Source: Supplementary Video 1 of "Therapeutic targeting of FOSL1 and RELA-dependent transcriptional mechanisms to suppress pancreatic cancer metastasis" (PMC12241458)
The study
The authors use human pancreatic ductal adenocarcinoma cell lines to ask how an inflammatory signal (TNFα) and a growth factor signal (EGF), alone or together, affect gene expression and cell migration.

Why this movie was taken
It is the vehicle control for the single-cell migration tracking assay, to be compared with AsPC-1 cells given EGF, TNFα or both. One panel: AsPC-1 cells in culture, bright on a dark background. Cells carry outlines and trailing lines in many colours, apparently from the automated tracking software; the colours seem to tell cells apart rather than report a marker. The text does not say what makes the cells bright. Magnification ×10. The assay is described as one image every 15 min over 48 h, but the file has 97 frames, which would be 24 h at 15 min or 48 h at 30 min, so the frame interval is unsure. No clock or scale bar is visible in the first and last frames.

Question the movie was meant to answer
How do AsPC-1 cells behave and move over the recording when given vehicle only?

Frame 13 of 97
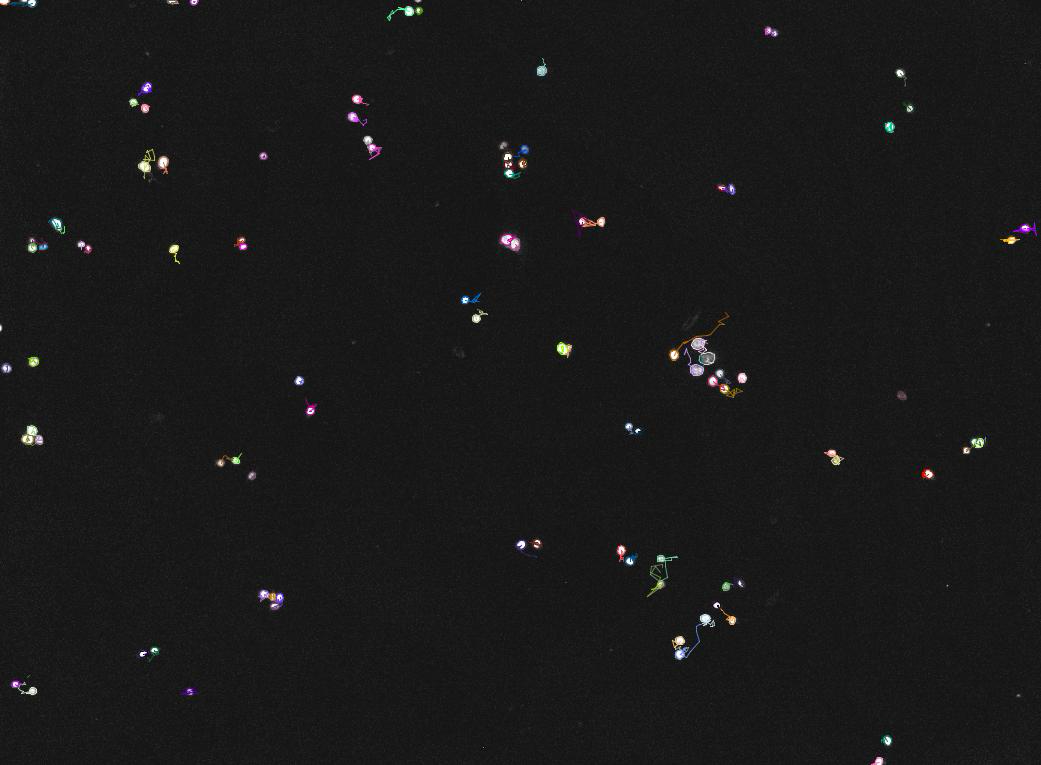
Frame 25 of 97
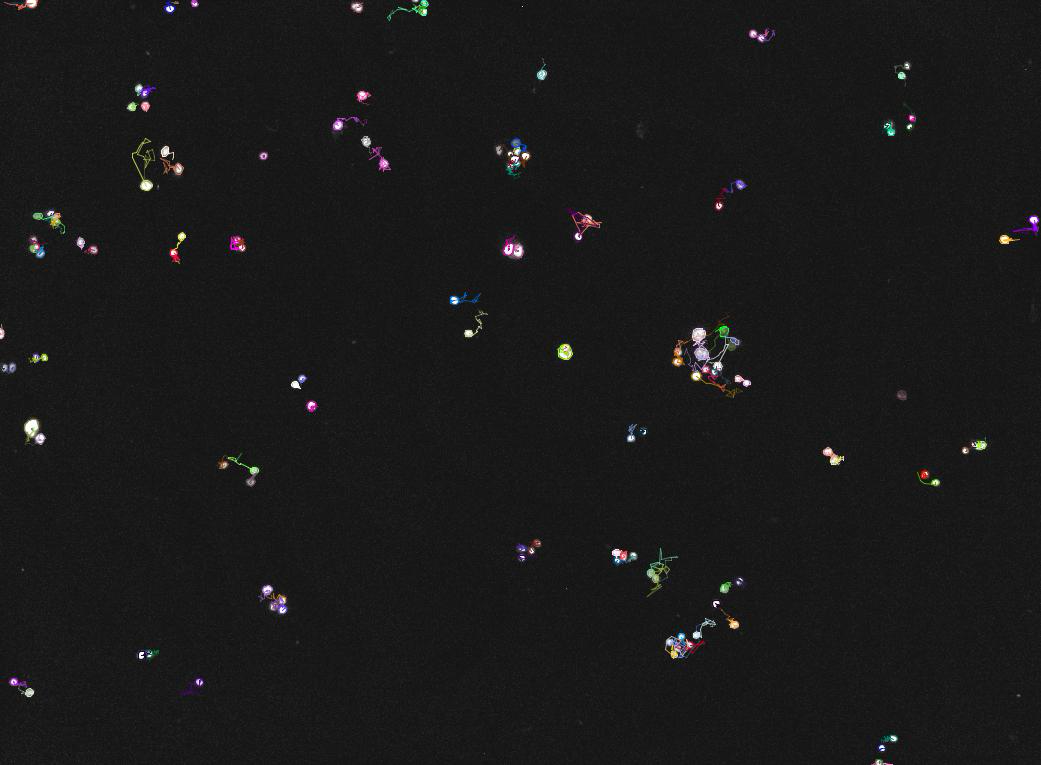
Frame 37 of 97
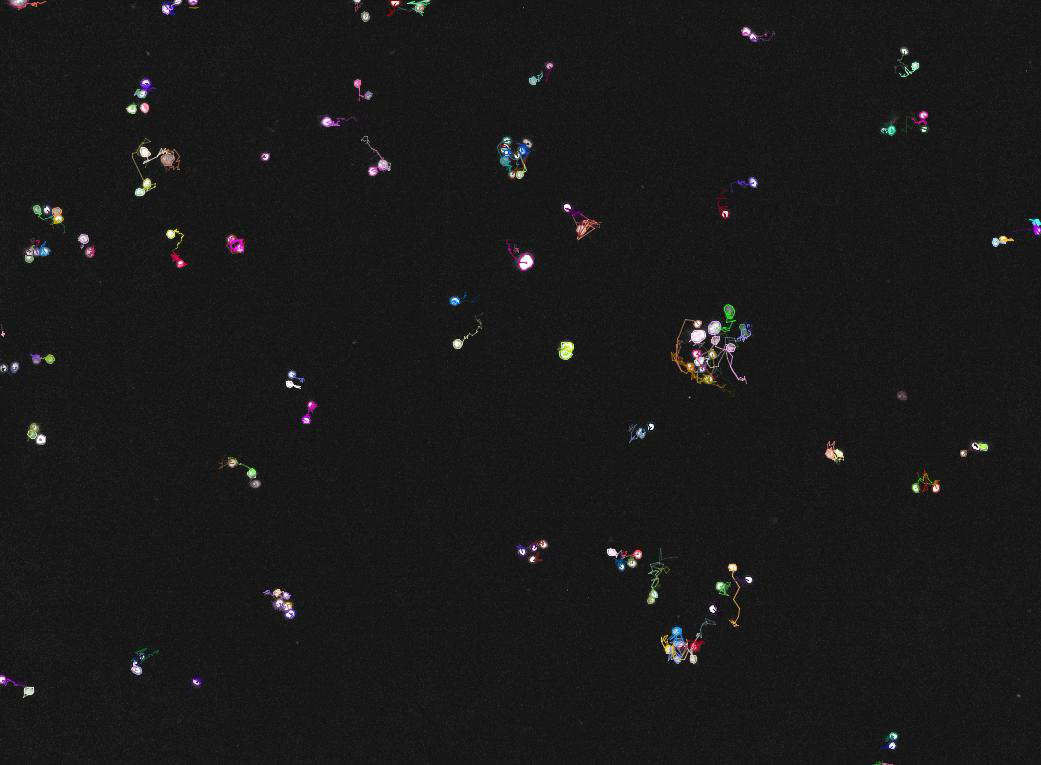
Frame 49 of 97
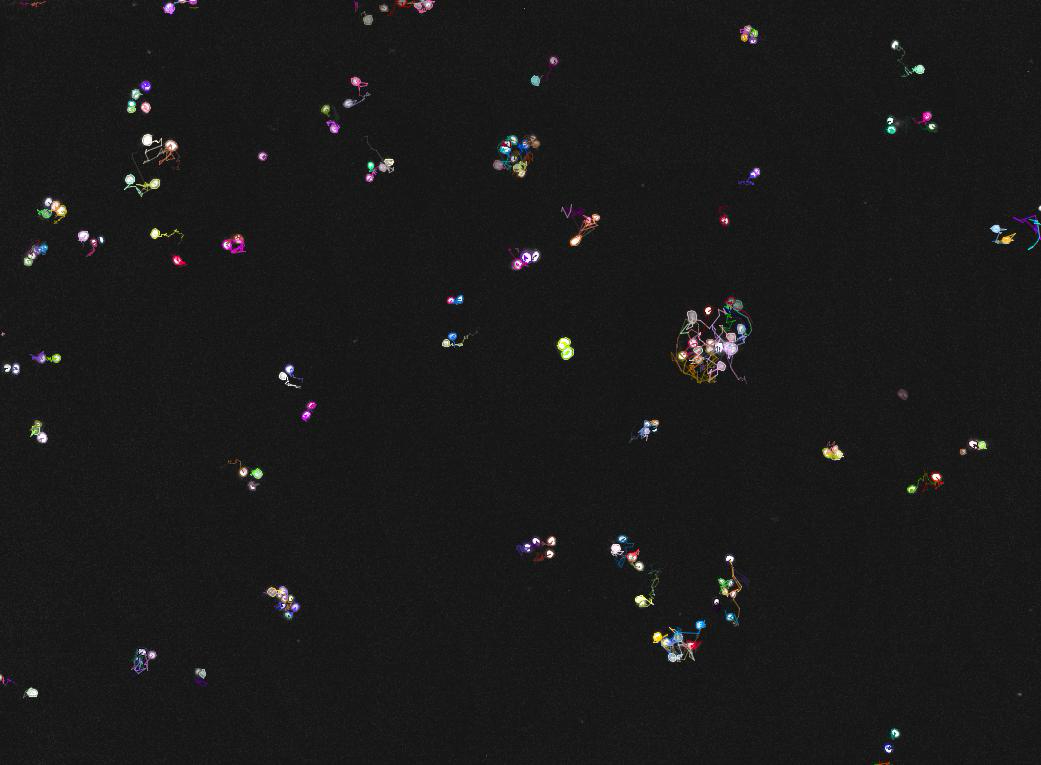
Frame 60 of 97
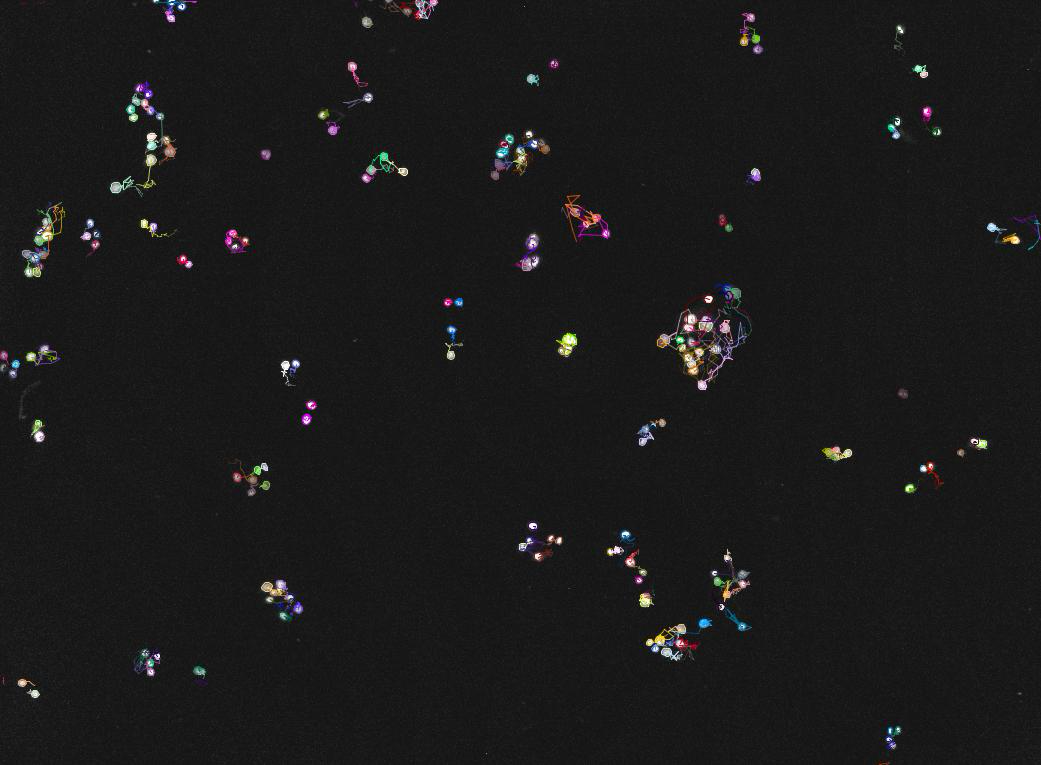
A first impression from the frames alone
Two adjacent bodies become one bright round body, which later resolves into three. Frames: two bodies pressed together since frame 1 appear as one very bright compact body at frame 33. It stays compact to about frame 39, shows internal lobes at 39-42, and is a row of three bodies by 44-47. Knowledge: a binucleate or tetraploid cell entering mitosis pools its chromosomes on one spindle, and extra centrosomes can cause delayed, multipolar division. Inference: a 2-to-1-to-3 sequence with a compact phase of several frames fits this. Two overlapping cells, one of which divides, would look similar, and so would one cell inside another (entosis).

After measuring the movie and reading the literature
Two touching nuclei brighten, then become four
In one spot of one movie, two touching cancer-cell nuclei draw into a bright lump and later appear as four nuclei, not three, most simply because two neighbouring cells divided a short time apart while one nucleus lay hidden behind another.

First, what could not be tested. The signal is a nuclear dye. There is no membrane or spindle label, and the bright core is near display saturation. So the movie cannot say whether the two nuclei sat in two cells or in one. Intensity could not decide either: the total falls and then rises across the event.

The event itself is real, once, in one movie. Two touching nuclei, together since frame 1, shrink in area by about a fifth and brighten at frame 33. The field does not shift or jump.

Two parts of the first description need correcting. The object is not clearly one round body: one tracking outline encloses a notched, elongated object with two maxima in five of six frames. And it does not end as three. Frame 40 shows four lobes in a cross. A fourth nucleus slides out from behind the middle one at frames 51-52, with no bright plate seen before it, and the four part as two pairs. The hidden-nucleus reading of frames 44-50 is an inference: the middle body is brighter than its flanks by 1.4-1.9 times in four frames, but not clearly in frame 45, and later one flank equals it.

Two nuclei in and four out is what two ordinary divisions give. I looked for paired division elsewhere in this movie. In two of six neighbouring pairs or groups both cells clearly divided close together, 4 and 6 frames apart; the other four were unclear. Published work reports similar cycle lengths in sister cells. Against this reading, those clean divisions lacked such a long, very bright phase, and the cross at frame 40 has a common centre. A single binucleate cell dividing four ways therefore stays possible, at about 0.22; divisions of binucleate cells into several daughters are documented. A three-way division is contradicted by the fourth nucleus. Cell-in-cell invasion and cell death fit poorly.

The same search gave nine hits in three other movies. All were viewed, and none was a clear repeat, though some start at frame 1. The paper's tracking figures show tracks and speeds only.

Verdict: a real, most probably ordinary event that looks unusual through saturation, merged outlines and overlap.

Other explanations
1. One binucleate or tetraploid cell dividing into four, about 0.22. For: bodies always touching, one prolonged compact phase, cross at frame 40. Against: two maxima mostly persist, products part as two pairs. Not excluded.
2. Division into three as first read, about 0.03. Against: fourth body from 51-52.
3. One cell divides at 39-43 and the middle body at about 51, about 0.07. For: total signal rises then; middle excess is less than twofold. Against: no brightening or plate seen before 51; four lobes at frame 40.
4. Entosis or temporary stacking without paired division, about 0.02. Against: no crescent round an inner body, number doubles.
5. Apoptotic fragments, about 0.01. Against: nucleus-sized bodies persist to frame 97.
6. Stage, focus or splice artefact, below 0.01. The single outline at 33-37 is a segmentation merge.

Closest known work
Nearest: PMC3208627 (passages opened): most induced binucleate cancer cells enter mitosis, with bipolar, tripolar and tetrapolar spindles. Same: the mechanism proposed by the first reader. Differs: induced binucleation, chromatin and spindle labels.
PMC5355243 (passages opened): a binucleate cell filmed dividing into three. Same: 2 to 1 to 3. Differs: here four, and binucleation unproven.
PMC7018508 (passages opened): sister cells have similar cycle lengths. Same: makes paired division ordinary. Differs: not AsPC-1.
PMC5505699 (abstract only): mitosis-driven entosis; no sign here.
PMC7536414 (abstract only): centrosome abnormalities in pancreatic cancer cells after Cdc6 disruption.
Left as new: nothing established; at most one unproven spontaneous AsPC-1 example.

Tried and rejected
Total signal as a conservation test: fails, with a fall and then a rise over the event. Lobe counting alone: noisy. Automated 1-to-2 division finder: mostly tracking noise or passers-by. Comparing compact-phase length: too few clean divisions, and the four clean ones do not match the long bright phase. Early large bright hit in the main movie: a cluster nucleus that did not divide in the frames viewed.

